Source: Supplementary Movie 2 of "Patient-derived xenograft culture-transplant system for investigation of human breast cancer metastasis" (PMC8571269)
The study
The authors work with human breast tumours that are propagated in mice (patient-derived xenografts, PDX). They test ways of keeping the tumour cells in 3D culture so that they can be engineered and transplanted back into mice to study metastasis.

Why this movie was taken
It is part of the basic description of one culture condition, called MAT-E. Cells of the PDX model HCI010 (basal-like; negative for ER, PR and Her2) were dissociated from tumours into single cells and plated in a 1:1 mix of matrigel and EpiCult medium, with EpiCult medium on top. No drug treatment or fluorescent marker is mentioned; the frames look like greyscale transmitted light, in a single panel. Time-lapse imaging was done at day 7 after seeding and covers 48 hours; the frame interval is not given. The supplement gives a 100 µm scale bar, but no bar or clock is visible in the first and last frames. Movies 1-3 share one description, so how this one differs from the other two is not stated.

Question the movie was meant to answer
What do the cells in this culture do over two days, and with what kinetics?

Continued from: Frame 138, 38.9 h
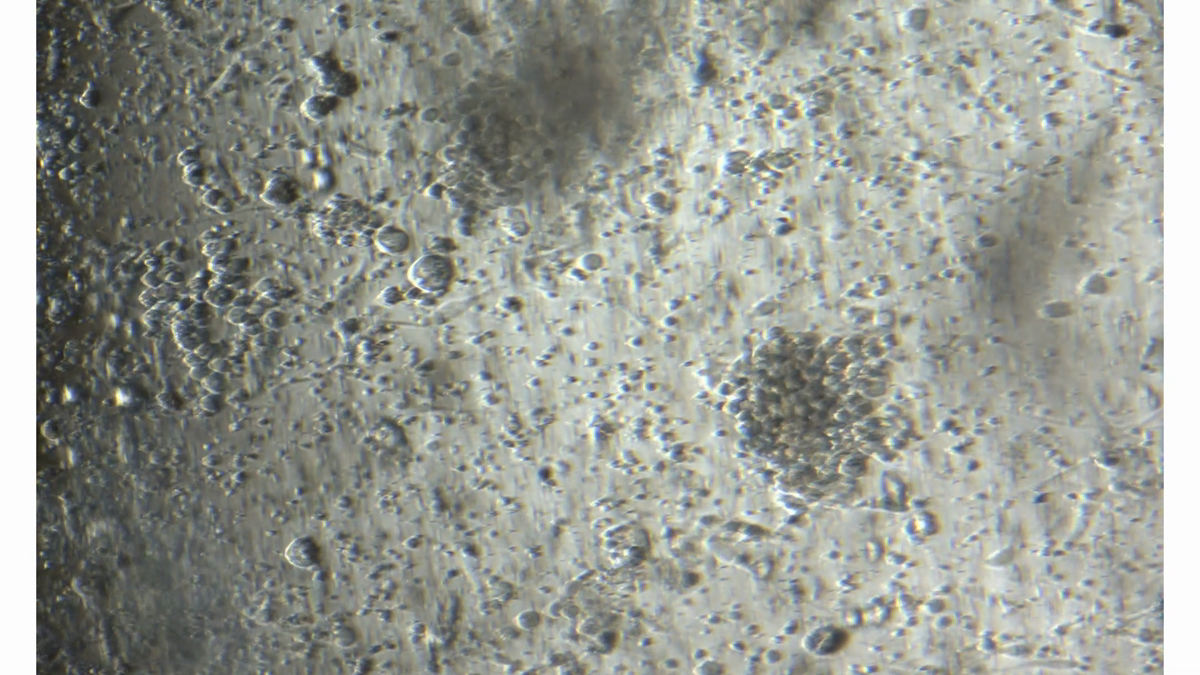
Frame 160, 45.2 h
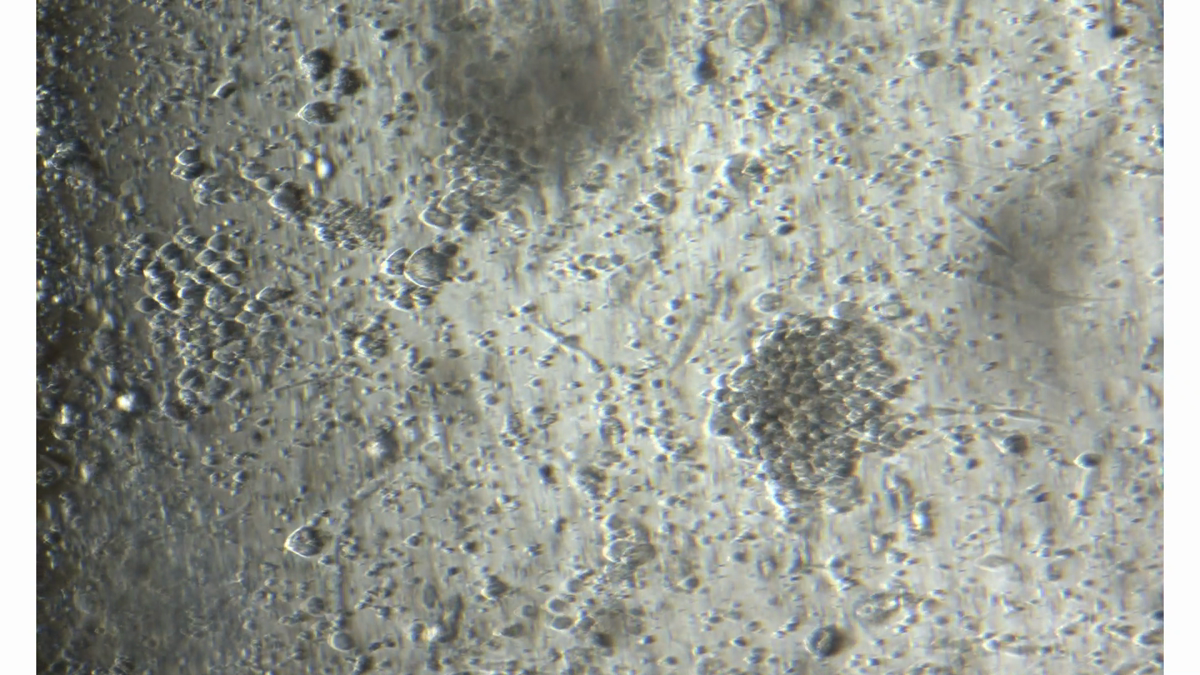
The dense colony is pulling its frayed edge back in while spindle migration resumes around it. From about 42 h its loose outer cells pack against the core, and by 45.2 h the tight cobblestone reaches nearly the whole margin, probably through renewed cadherin contact. Its outline also grows by about a tenth in this interval, continuing its slow expansion; recapture of loose cells can explain the packing, while division inside the colony is the likely source of much of the longer-term growth, though I cannot see it directly. A round cell lies just outside its upper margin from about 41 h without joining.

Spindles reappear beside the colony by 42 h, one holding its diagonal from 44 to 45.2 h. Of the two rounded cells to its right, the lower stays round and undivided until about 42 to 43 h; by 44 h neither is visible as such, and thin spindles lie nearby. If they are the same cells, they paused and re-elongated rather than dividing.

Contacts remain reversible: the round body between the clumps settles and flattens against the large smooth one from about 42 to 43.5 h, while the dark clump at the top separates into three bodies, one lemon-shaped. Low in the gel, a long-rounded cell becomes pointed after 44 h, suggesting polarisation.

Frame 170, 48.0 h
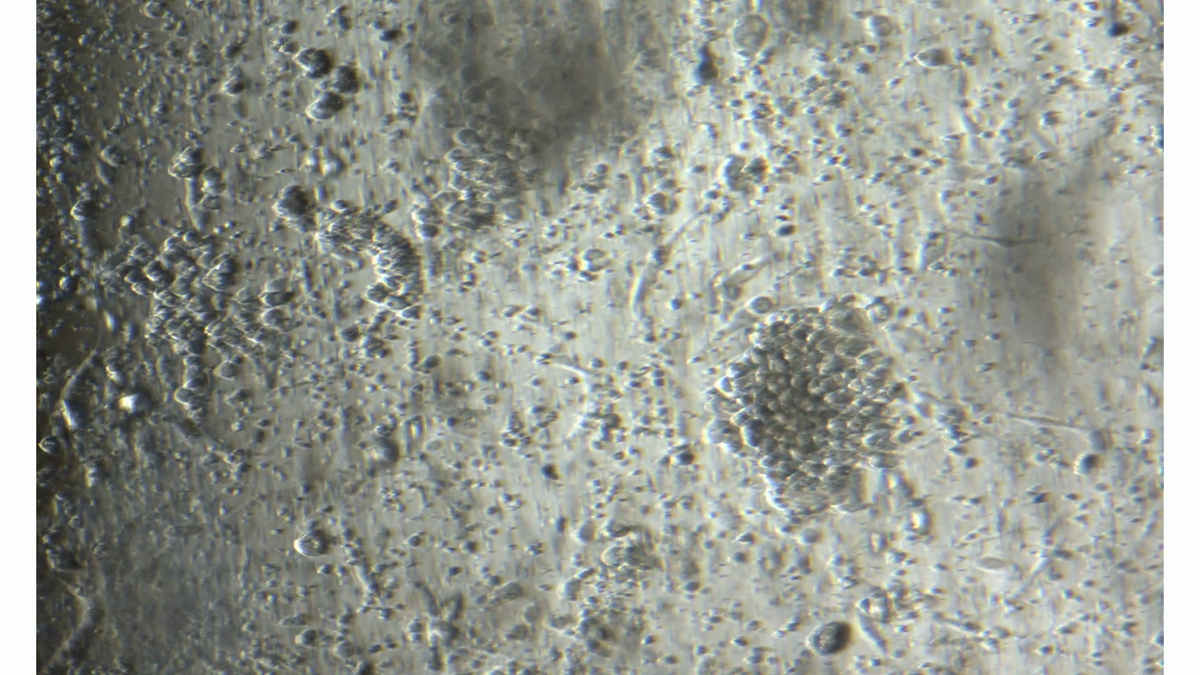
Two neighbouring tumour-cell clumps now join, the clearest coalescence in the movie. The large smooth clump, with the round body already pressed against it, loses its single rounded outline by 45.7 h, its cells bulge apart, and it meets the ragged clump at about 47 h; by 48 h they form one continuous curved band. Loosening before joining suggests that cells must relax their old contacts to make new ones, probably through cadherin turnover and actomyosin contraction. Tumorigenic breast and melanoma lines also coalesce in matrigel (PMC5338862). Given earlier reversals, the union may not last.

At the top, the lemon-shaped cell touches the dark clump again by 46.6 h. Low in the gel, the pointed cell rounds up, so its polarisation was brief. A thick, elongated cell stretches from the small group above the loose colony toward it after 47 h.

The dense colony stays compact and anchored; an elongated cell lies along its upper margin from 46.6 h, possibly the round one seen there earlier. Its outline now covers about 1.8 times the area it had at 0 h. Across 48 h, migration and contact exchange act within hours, while growth is slow and steady; it probably reflects division, but only one likely division was seen.

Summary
Human basal-like breast cancer cells in this matrigel-EpiCult gel do two things at different speeds: they crawl and trade contacts within hours, and their dense colony grows steadily over two days. Cadherins, integrins and actomyosin are the likely machinery, but none is labelled. Spindle cells, of tumour or mouse origin, elongate, turn and round up throughout. Small clumps exchange contacts: a chain linked the loose colony to a dark round clump by 25.8 h and broke by about 27.8 h; a round body sat against a ragged clump, jumped to a large smooth clump between 29.5 and 29.8 h, left it by 31.8 h, and pressed against it again by about 43 h. The smooth clump kept its outline until 45.4 h, then loosened and joined the ragged clump at about 47 h.

The dense colony stayed anchored, frayed at its open edge by 38.9 h and was compact again by 45.2 h. Its outline grew to about 1.3 times its starting area by 14.8 h, 1.4 times by 21 to 26 h and 1.8 times by 48 h. If it kept its shape, its volume more than doubled. One likely division was seen beside it: a round cell became two-lobed from about 10.5 h and two separate cells by about 18 h.

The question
The movie answers much of it. Spindles change within an hour or less, contacts between groups form and break over minutes to hours, and the dense colony enlarges slowly, its area on course to double in somewhat over two days. The dense colonies in the two companion movies also enlarge, one to about 1.65 times its area, so growth is not special to this field. The best coalescence is the curved band at 48 h, separate clumps at 38.9 h; the dark clumps at the top touched, parted and touched again without merging. Division rates and cell identity are not resolved, because cells are unlabelled, move through focus and cannot be followed inside colonies. Flattening and recruitment may add to the area.

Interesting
The smooth clump lost its single outline before joining its neighbour. Relaxed cortical tension may let clumps merge. The sequence is clear, the mechanism a guess. Imaging labelled E-cadherin and myosin, with and without myosin inhibition, would test it.

Not every two-lobed shape is a division. The pair above the dense colony stayed apart, but a larger body in the open gel became two-lobed at 21 h and was one again by 21.9 h, as after failed cytokinesis or in a small clump pulling apart. Nuclear labelling would tell these apart, EdU would measure proliferation, and z-stacks would exclude flattening.

Some spindle and rounded shapes seem interchangeable: two cells right of the dense colony rounded by about 36 h, and a stretched cell beside the dark round clump became oval at 29.3 h. Tumour cells may switch migration modes, or the spindles may be mouse stroma, which can overgrow xenograft cultures in basement-membrane gel and form dark clusters (PMC8933543). Confidence is high for shape change, low for identity. Tracking labelled cells, then staining for human-specific antigen and vimentin, would decide.

